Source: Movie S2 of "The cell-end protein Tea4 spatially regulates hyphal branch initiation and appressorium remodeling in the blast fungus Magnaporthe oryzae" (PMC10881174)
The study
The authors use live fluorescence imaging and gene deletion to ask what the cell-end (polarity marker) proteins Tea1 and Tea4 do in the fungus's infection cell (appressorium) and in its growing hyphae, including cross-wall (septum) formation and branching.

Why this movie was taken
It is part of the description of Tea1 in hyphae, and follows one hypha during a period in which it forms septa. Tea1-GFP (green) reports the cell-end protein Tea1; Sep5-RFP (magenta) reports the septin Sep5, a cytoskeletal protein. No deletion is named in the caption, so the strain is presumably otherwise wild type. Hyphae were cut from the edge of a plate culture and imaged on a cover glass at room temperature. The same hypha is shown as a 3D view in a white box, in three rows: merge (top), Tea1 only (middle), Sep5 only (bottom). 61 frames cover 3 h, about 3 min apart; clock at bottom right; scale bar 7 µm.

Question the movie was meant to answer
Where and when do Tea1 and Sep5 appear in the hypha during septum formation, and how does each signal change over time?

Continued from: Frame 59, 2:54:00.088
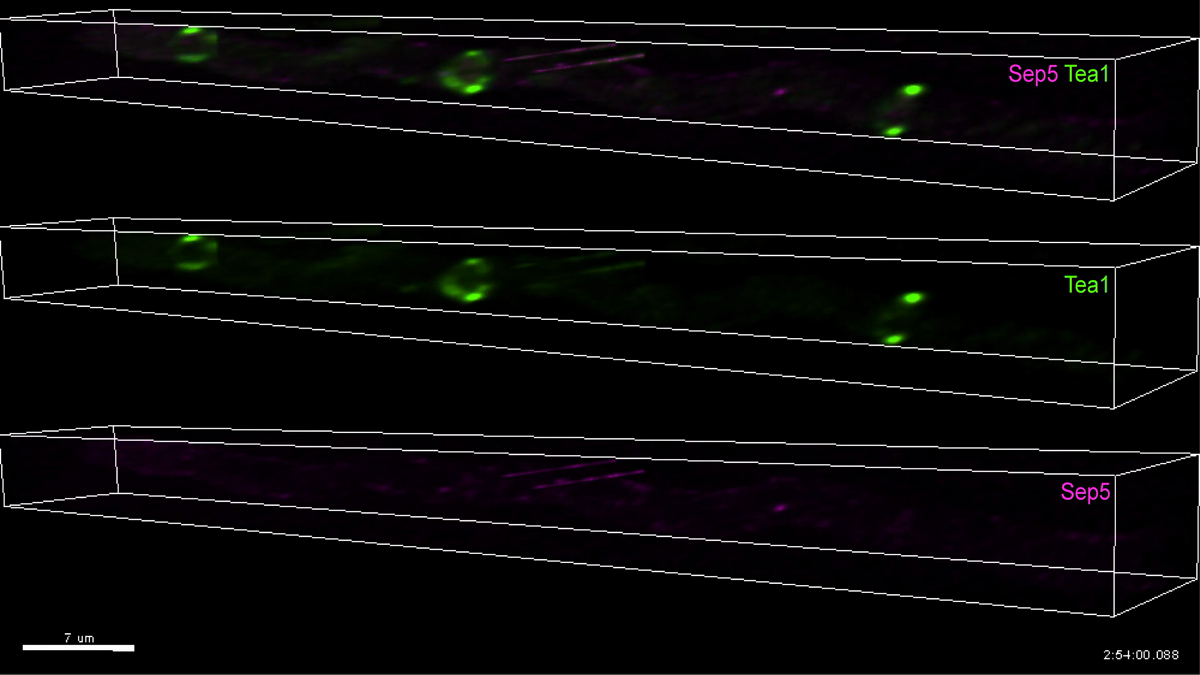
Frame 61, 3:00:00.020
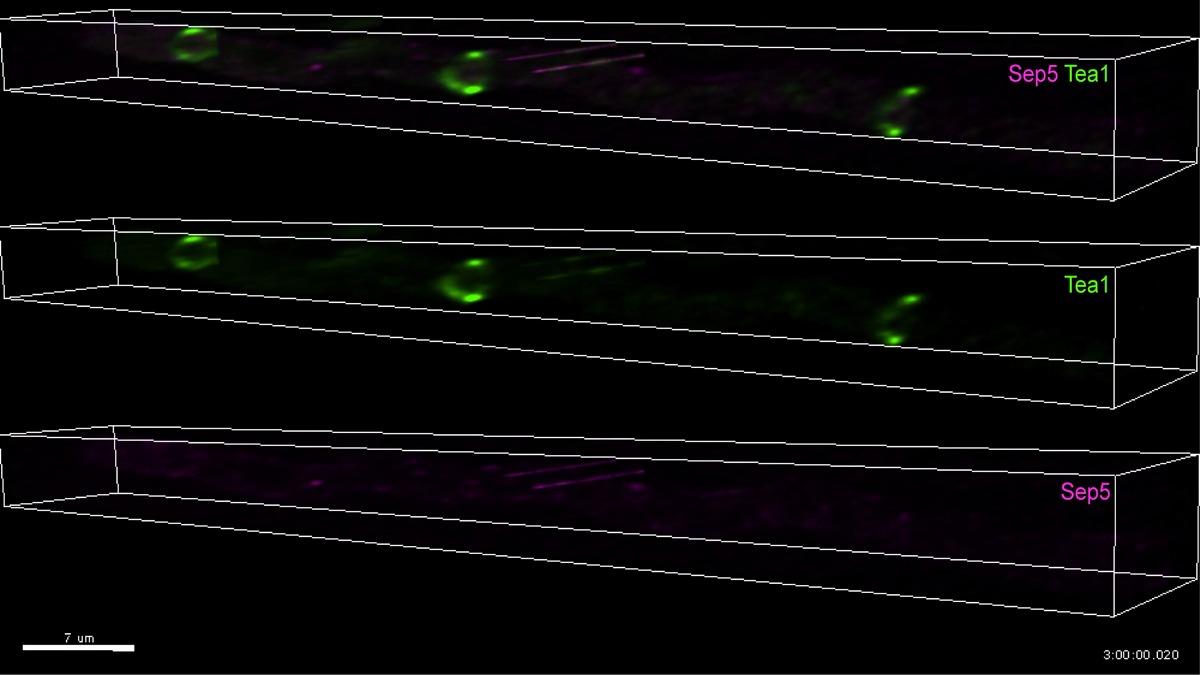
The hypha ends the movie still holding Tea1 at the rims of all three septa, and its distribution along those rims keeps shifting. At the third septum a middle focus, visible around 2:48–2:51 but not at 2:54, is back on the weak arc at 2:57; by 3:00 it has faded into a broader arc and one of the two opposite foci has dimmed. The second septum's rim is fuller, while the first opens on one side again. Tea1 thus probably redistributes or exchanges on an anchored rim, which weakens my idea of progressive clustering as septa mature. At fission yeast cell ends, however, bleached Tea1 recovers little in 5 minutes (PMC3094757), so some of these 3-minute changes may be detection noise.

The Sep5 spot between the first and third septa is gone by 2:57, and other faint spots appear elsewhere, so it was a transient cluster and not a new division site.

Across three septa, Sep5 forms a ring, contracts inward and largely leaves within about 15–25 minutes. Tea1 is first seen 3–6 minutes after Sep5, becomes bright as Sep5 contracts or just before, and stays, for over two hours at the first. Its function there remains untested here, and no branch emerges.

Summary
A hypha subdivides its tube by assembling a ring at the cortex and building a septum inward from it. Here Sep5 and Tea1 share each site briefly, then separate. For about 45 minutes the hypha made no ring: Sep5 was mostly cytoplasmic and Tea1 faint, with only passing spots. Sep5 then traced a thin ring at 48 minutes, and by 54 it had narrowed by roughly 30% as Tea1 became strong around it. Sep5 filled in at 57 minutes and was nearly gone by 66. Tea1 briefly filled the septal plane too, but its rim stayed at full width, probably anchored where septum meets side wall. About an hour later the compartments on both sides divided the same way, with bright rings at 1:54 and 2:06. At the third septum Sep5 shrank to a bar, then a central spot by 2:15, as expected if septins ride the ingrowing membrane. Tea1 remained on all three rims at 3:00, fluctuating along them. No branch emerged. Membrane, wall, actin and nuclei were unlabelled.

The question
The movie answers this clearly for location and overall sequence, and fairly well for order of arrival. Both proteins gather at the septation site. Sep5 is detectable first at all three septa, at 48 minutes, 1:48 and 1:57. Tea1 is first seen one or two frames later (51 minutes, 1:51, 2:03) and bright at 54 minutes, 1:54 and 2:06, when Sep5 is already narrowing at the first two septa. Because Tea1 is dim and sampling is every 3 minutes, the true delay could be shorter. Sep5 then condenses inward (54–57 minutes, 1:54–1:57, 2:09–2:15) and largely leaves within about 15–25 minutes of appearing, while cytoplasmic Sep5 remains. Tea1 keeps its ring width and persists, as 1:42, 2:30 and 3:00 show. The movie does not show whether either protein recruits the other, or what Tea1 does there.

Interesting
First, the two flanking septa formed about 12 minutes apart, an hour after the first. Shared nuclear-division timing could explain this, but one pair may be coincidence; confidence is low. Filming a nuclear marker in many hyphae would test it.

Second, Tea1 at the first septum fell to about half while the new rings formed, then recovered by about 2:30. Competition for a limited, exchanging Tea1 pool could explain this, as could a focus change; confidence is low to moderate. All three rims also tend to thin on the same side in depth, so detection explains part of their open, C-like shape. Photobleaching part of a rim would distinguish exchange from sliding.

Third, Sep5 contracts inside a Tea1 rim that does not, suggesting separate anchors: ingrowing membrane for Sep5, side-wall cortex for Tea1. Confidence is moderate, because the pattern recurs at three septa. In the study's companion movie, stained wall outlines the septum as Sep5 condenses within it; Tea1 then sits along the septum and fades there as a Tea1-capped branch emerges beside it. A septal Tea1 rim might therefore prepare a branch site, but none of the three does so here. Imaging Tea1 after septin deletion or inhibition would show whether it needs septins to arrive or to stay.

